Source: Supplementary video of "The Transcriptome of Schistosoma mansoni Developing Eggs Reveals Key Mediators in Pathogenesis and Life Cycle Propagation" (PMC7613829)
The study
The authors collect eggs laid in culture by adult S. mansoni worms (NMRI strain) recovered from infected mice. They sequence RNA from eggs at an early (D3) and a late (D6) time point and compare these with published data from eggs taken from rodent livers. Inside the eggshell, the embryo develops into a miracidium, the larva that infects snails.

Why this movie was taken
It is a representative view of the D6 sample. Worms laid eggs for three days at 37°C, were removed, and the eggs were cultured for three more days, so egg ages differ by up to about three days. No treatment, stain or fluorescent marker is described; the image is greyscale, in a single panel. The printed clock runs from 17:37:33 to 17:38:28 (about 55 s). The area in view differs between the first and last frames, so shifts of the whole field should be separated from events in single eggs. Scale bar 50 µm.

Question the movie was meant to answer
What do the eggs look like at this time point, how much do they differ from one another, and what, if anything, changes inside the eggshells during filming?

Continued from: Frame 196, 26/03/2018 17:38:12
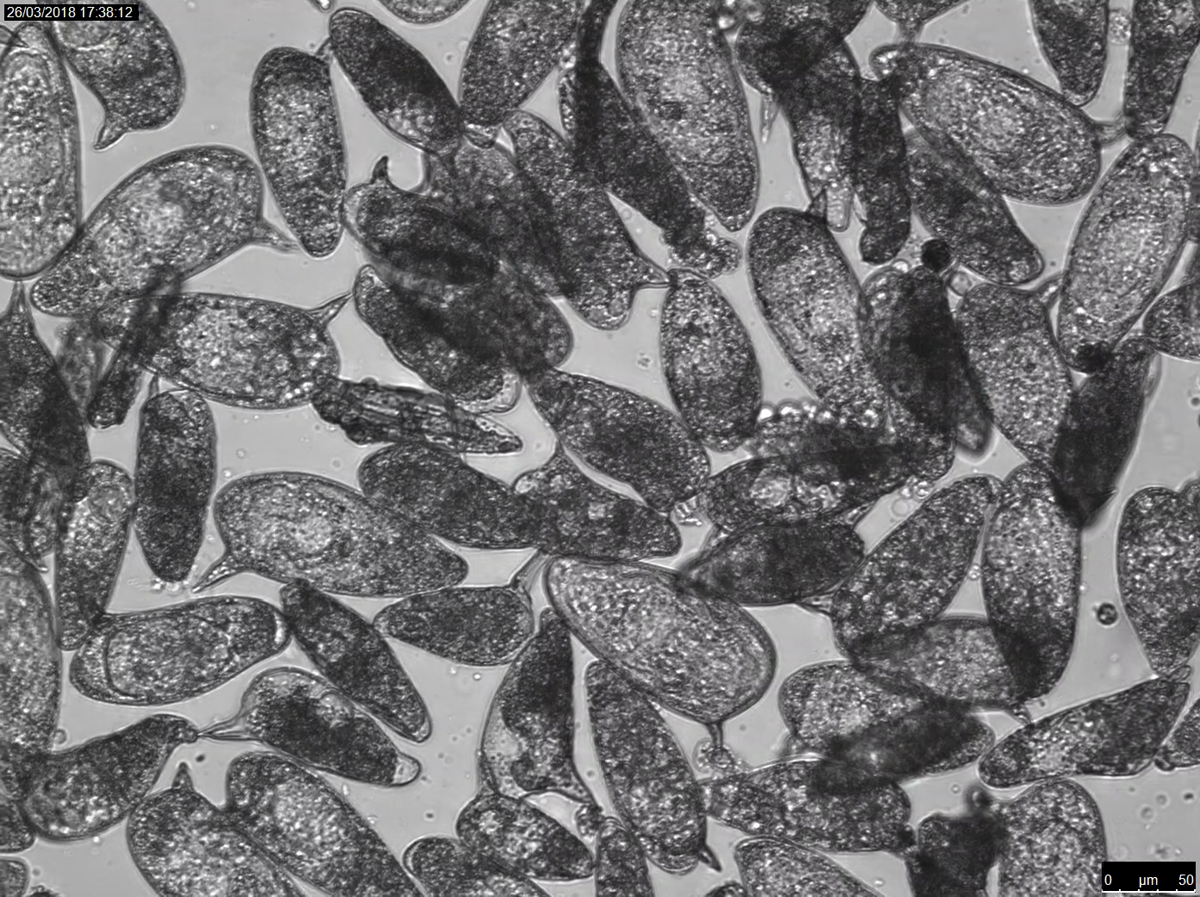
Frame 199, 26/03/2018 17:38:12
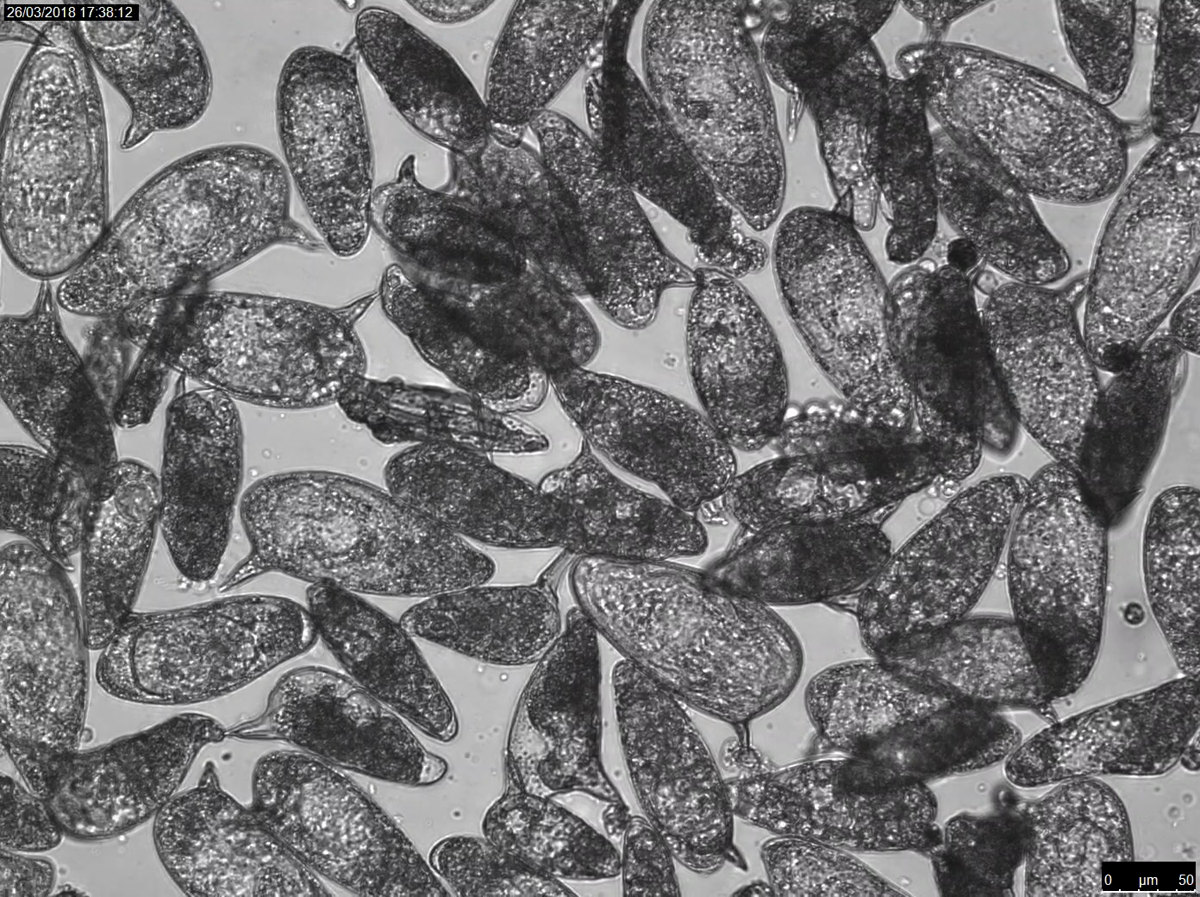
The upper-left larva moves while the stage carries the culture sideways by about 14 µm. Its granules change arrangement relative to its own shell over roughly half a second, and the pale middle of the bent egg beside it also rearranges about now, whereas most eggs, loose debris and the refractile droplets on the dark egg simply shift together. Blur streaks the granules briefly, so the exact form of these movements cannot be followed.

The shift brings almost all of the late-stage egg at the upper left edge into view. It measures roughly 60 by 140 µm, close to the size known from other work for mature *S. mansoni* eggs, whereas several dark, yolk-rich neighbours are visibly shorter and narrower. A smooth boundary runs just inside its shell around a granular body with a paler centre. It is probably a larva within its envelopes, though no cilia or flame cells can be resolved.

The lower-left egg with the inset boundary shows no clear further shift in this half second, so its embryo is probably between movements.

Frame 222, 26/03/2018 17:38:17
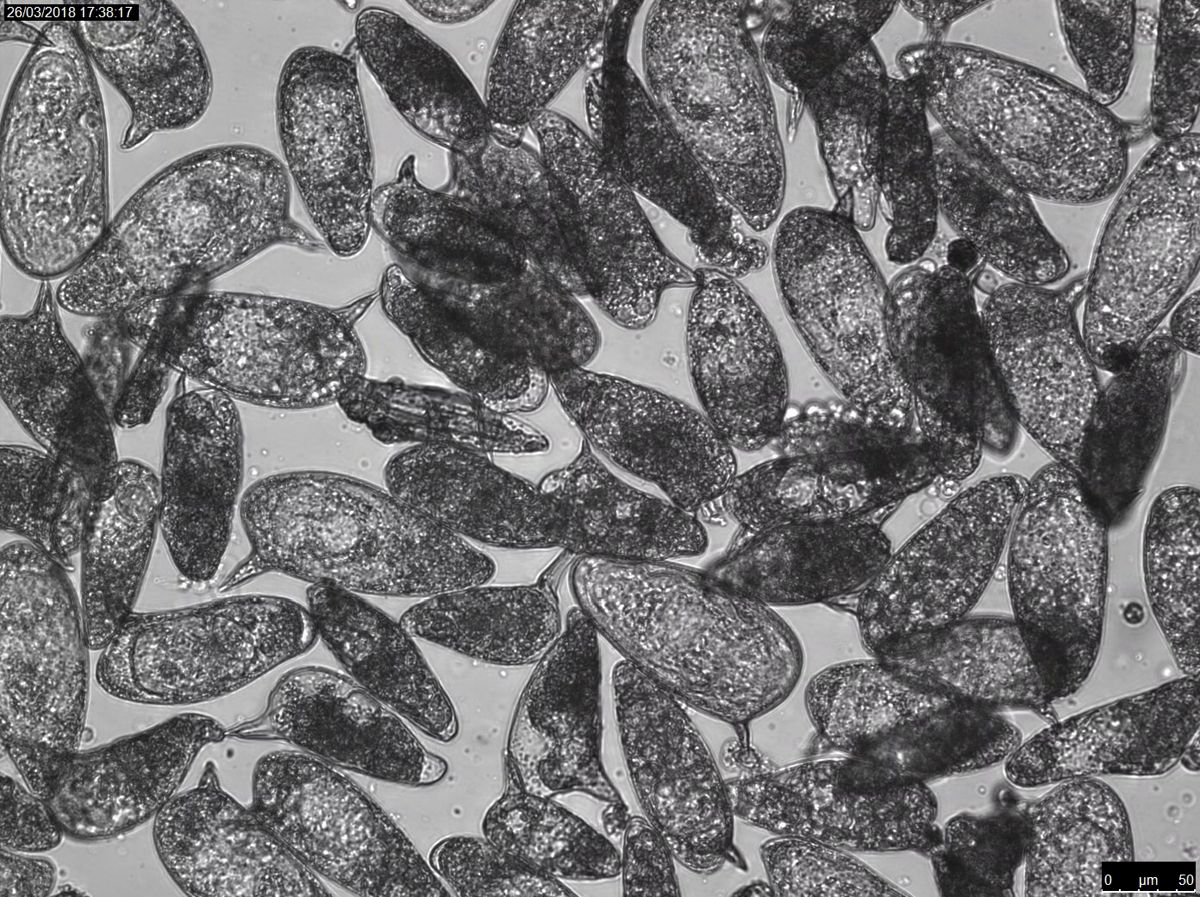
At least five larvae move inside their shells in this interval, the clearest being the one in the late-stage egg at the upper left edge. It makes a small shift near 17:38:14, then contracts strongly between 17:38:15 and 17:38:16: granules slide by one to two micrometres between successive frames, the row across its middle breaks up, and the body margin indents beside a small round body and bulges below it, facing the neighbouring eggs. The shell keeps its outline. Circular and longitudinal muscle working against the confined body could produce this shape change, so it is probably a miracidium squeezing or turning within its envelopes.

Others act at their own times. The embryo inside the inset boundary shifts near 17:38:13, the broad egg at upper right rearranges near 17:38:15, and the broad egg at top centre and the bent egg follow near 17:38:17. The broad central larva makes smaller movements. Yolk-rich eggs between them stay equally sharp and unchanged, so stage movement and focus are excluded.

No shell breaks, so this is movement within the egg, not hatching.

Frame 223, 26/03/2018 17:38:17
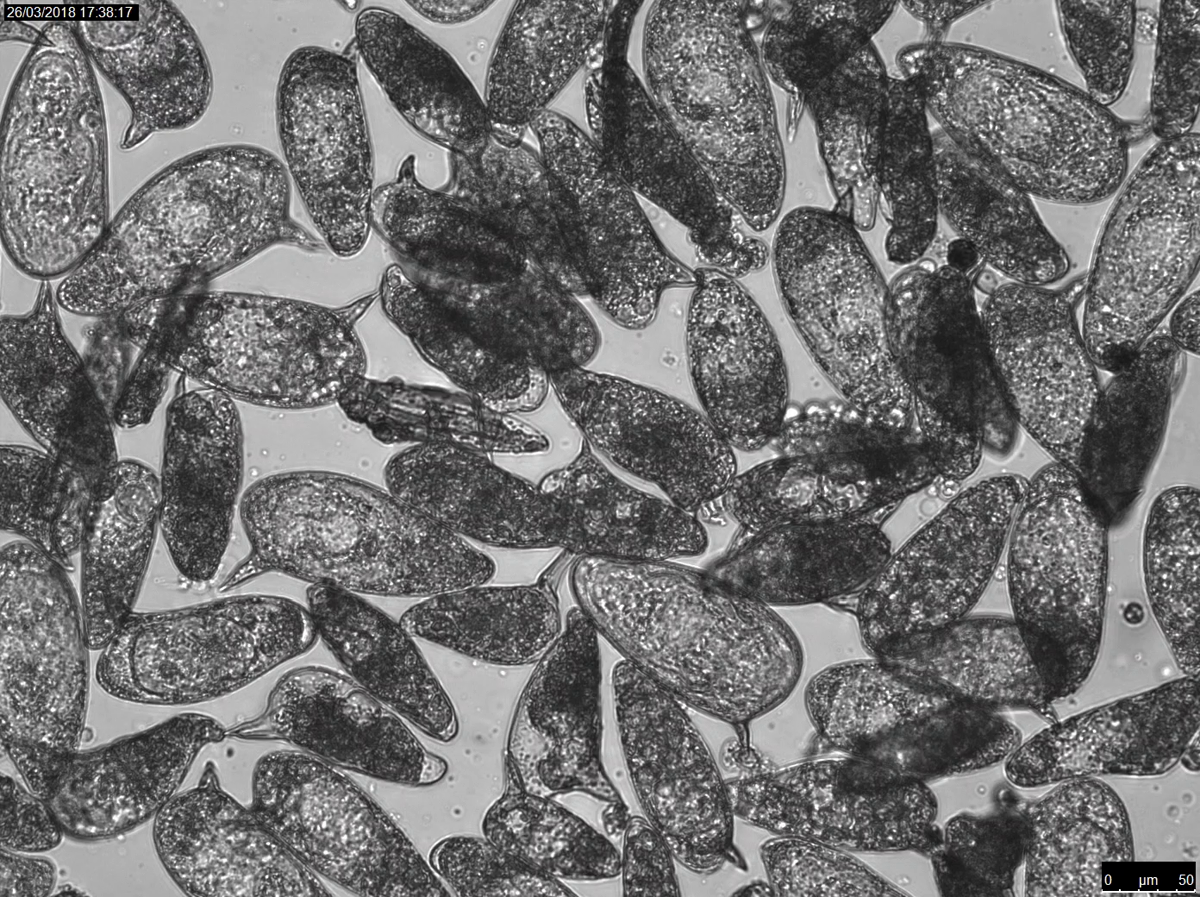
The larva in the upper-left egg probably keeps moving over this fifth of a second, a small continuation of the activity just seen. Its coarse granules shift slightly and the curved lines along the side facing its neighbours remain distinct, while the shell stays in place. A small round vesicle-like body near that side hardly moves, so it may lie in the fluid or envelope outside the larva rather than within it.

The broad egg at top centre, the bent egg and the embryo inside the inset boundary also change very slightly, as expected in bouts already under way or just starting. Neighbouring yolk-rich eggs keep their granules and spine contacts, so stage drift is not the cause. These changes are small, and this interval alone would not prove movement. The broad egg at upper right, which moved about a second earlier, is now at rest.

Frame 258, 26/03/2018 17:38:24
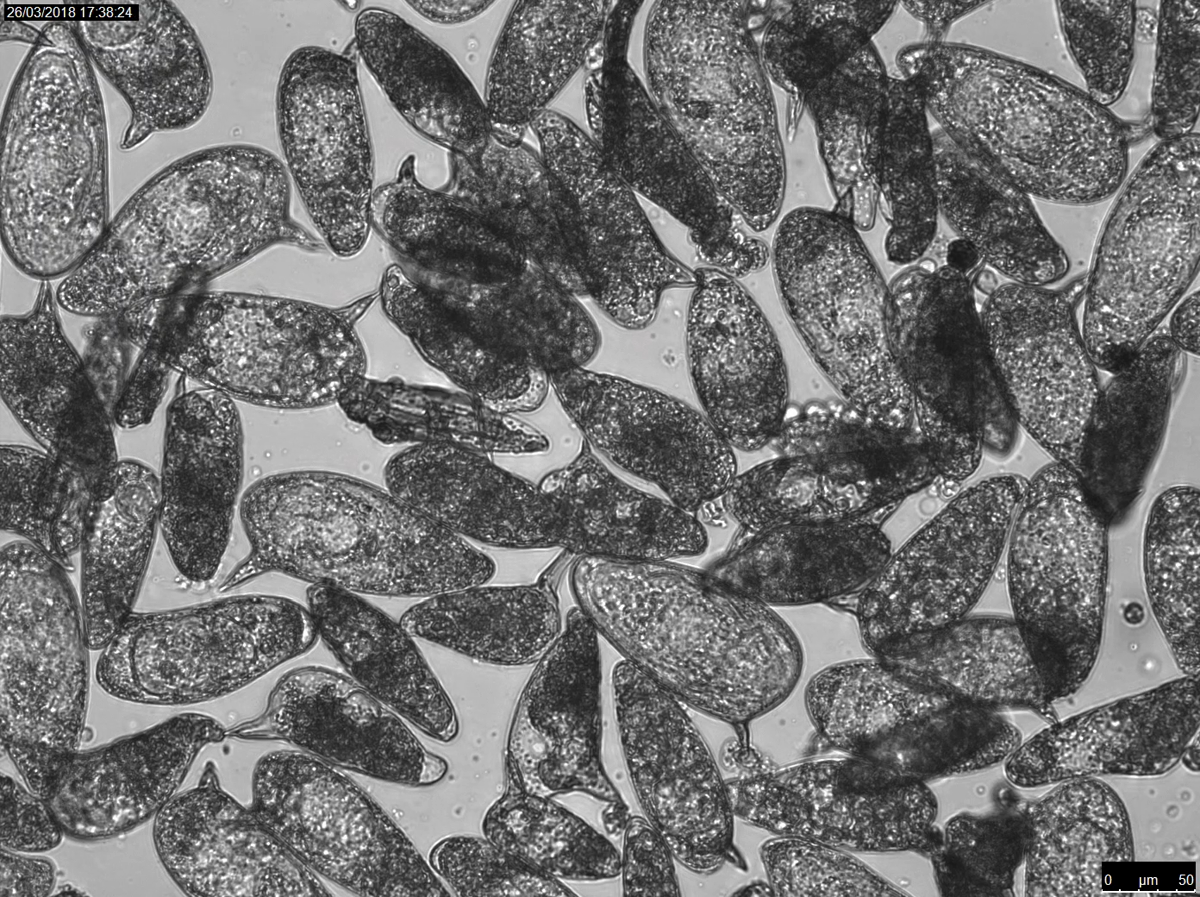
The larva in the upper-left egg stays active for about four of these seven seconds and then comes to rest. Until about 17:38:21 its coarse granules and long side folds keep rearranging; the changes then slow and stop, while the shell never moves. The small round body near one side keeps its place but becomes less distinct, so it probably lies outside the larva. This is a bout of muscle contraction with an end, not continuous turning.

The broad central larva moves most clearly near 17:38:20, when its mid-body patches and folds rearrange while the distorted egg beside it does not change. The embryo inside the inset boundary twitches near 17:38:18, and the top-centre and bent eggs finish their bouts by about 17:38:19; the bent egg stirs again near 17:38:24. The upper-right larva makes only small movements.

Motility is thus shared by at least six late-stage eggs in this view. The dark, yolk-rich eggs remain still, and no larva hatches.

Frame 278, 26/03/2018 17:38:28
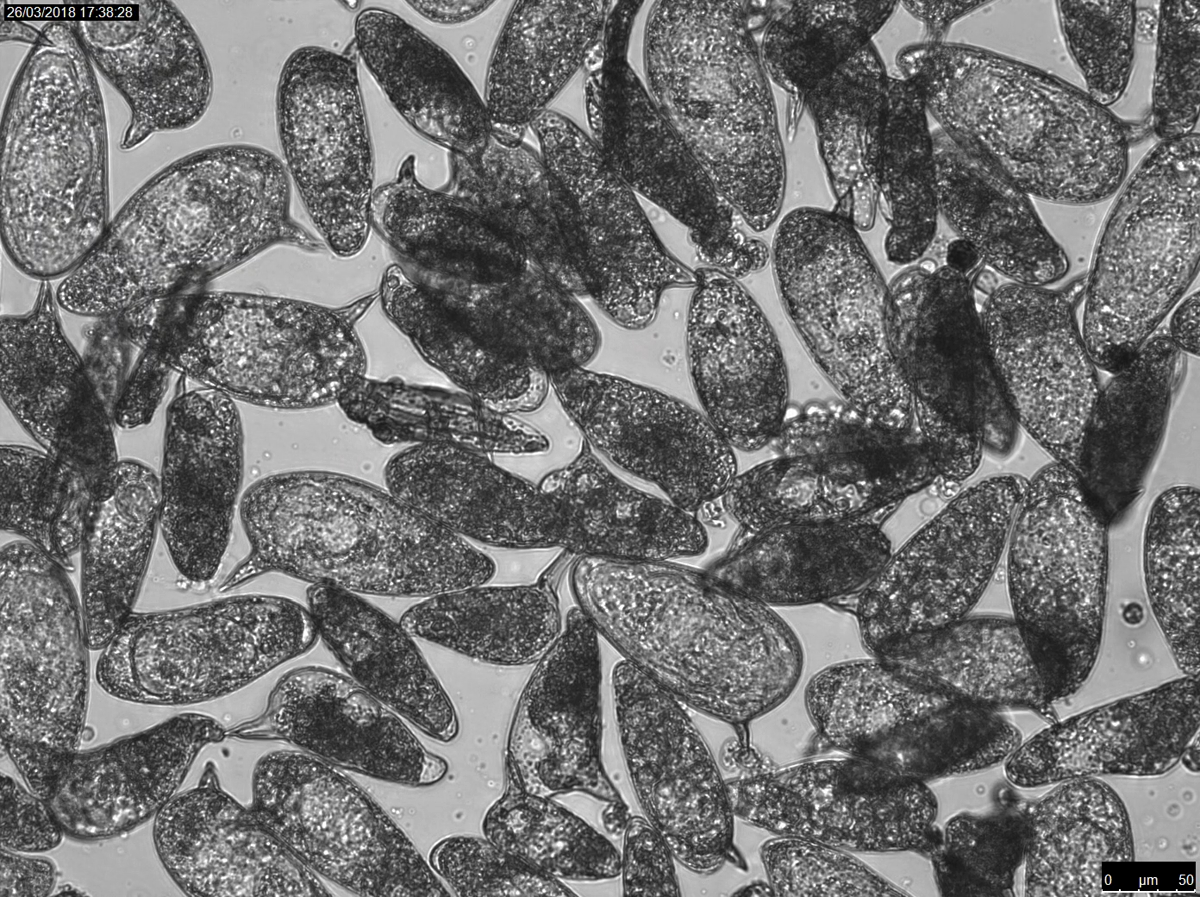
Four larvae move in these last four seconds, while the upper-left and top-centre ones rest. The embryo inside the inset boundary shifts near 17:38:25 and then returns close to its earlier position, a twitch followed by relaxation. In the broad central egg the granules and curved folds rearrange strongly from about 17:38:27 to the end, most clearly toward the rounded end near the spine. The broad egg at upper right rearranges over the last second: its pale middle becomes a compact patch and a curved inner boundary stands out. The bent egg stirs briefly at the same time. Shells stay fixed and adjacent eggs keep their granule patterns, so these are probably miracidia contracting or turning within their envelopes, not focus changes.

The upper-left larva, so active earlier, is now as still as the yolk-rich eggs. A resting larva therefore cannot be told from a dead one in a few seconds.

The dark eggs stay unchanged and none hatches. This D6 sample thus mixes many motile larvae with younger or arrested embryos and probably failed eggs, so its RNA averages all of these.

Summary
Each *S. mansoni* egg encloses an embryo and vitelline cells. From other work, the embryo uses these reserves, the egg enlarges, envelopes form beneath the shell and a muscular miracidium develops within about six days (PMC7815046). Several such states lie side by side here: small, dark, granular eggs, eggs with a pale centre and darker poles, and broad, translucent eggs with envelope-like contours or folds. Others are shrunken, creased or droplet-filled and have probably failed.

Larvae move inside their shells from the first seconds to the last. At least nine different late-stage eggs show it clearly. Four lie in the first area: at lower right, right of centre, at lower left and at the left edge (this last egg is later central). Five more appear as the stage moves: at upper left, upper right and top centre, the bent egg, and the egg with an inset boundary. A pale egg twitches slightly. Most bouts last about half a second to two seconds, the upper-left one longer, and begin at different times in different eggs, while shells and neighbouring eggs stay fixed. They are probably contractions of body-wall muscle. Stage travel from about 17:37:48 changes the area in view, and blur hides movement then. No shell opens.

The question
The movie answers this largely. It shows that D6 eggs are mixed: the sharp frames at 17:37:33, 17:38:05 and 17:38:28 put yolk-rich, intermediate, late-stage and probably failed eggs beside one another. Movement is clearest at 17:37:36-17:37:42, 17:37:54-17:37:56, 17:38:01-17:38:06 and 17:38:13-17:38:28. It is found almost only in broad or pale eggs with envelope-like contours, so many of the advanced eggs hold living, muscular larvae. Dark, yolk-rich eggs do not change, as expected for slow development, but also for arrest or death. The fraction alive or mature cannot be measured, because ages are unknown, each area is watched briefly, larvae pause, and overlap and focus limit staging.

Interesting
1. Larval activity comes in bouts that are not synchronised: the egg right of centre moves clearly once in the first 15 seconds, while the left-edge (later central) egg stirs through most of the movie. This could mean intermittent motor output in larvae awaiting hatching cues; in *S. japonicum*, arrhythmic twitching precedes hatching in water (PMC2575399), but no dilution is described here. I am sure of the movement, less so of its rhythm. Filming fixed fields for 30 minutes, then diluting the medium, would measure bouts and compare them with hatching.

2. Many eggs still look yolk-rich although the protocol makes every egg at least about three days old. Delay, poor fertilisation or death could explain this, since age alone may not. I am moderately sure. Tracking eggs laid within a few hours, with nuclear and viability staining, would separate these causes.

3. Probably failed eggs lie directly among living larvae, as at 17:38:12. In some, loose granules or droplets jiggle without pause, as in Brownian motion, quite unlike larval bouts. Degraded or leftover maternal and vitelline RNA may therefore dilute late-stage signals. The failure is likely from appearance; the RNA effect is a guess. Sequencing single eggs after imaging, or sorting by movement and translucency, would test it.

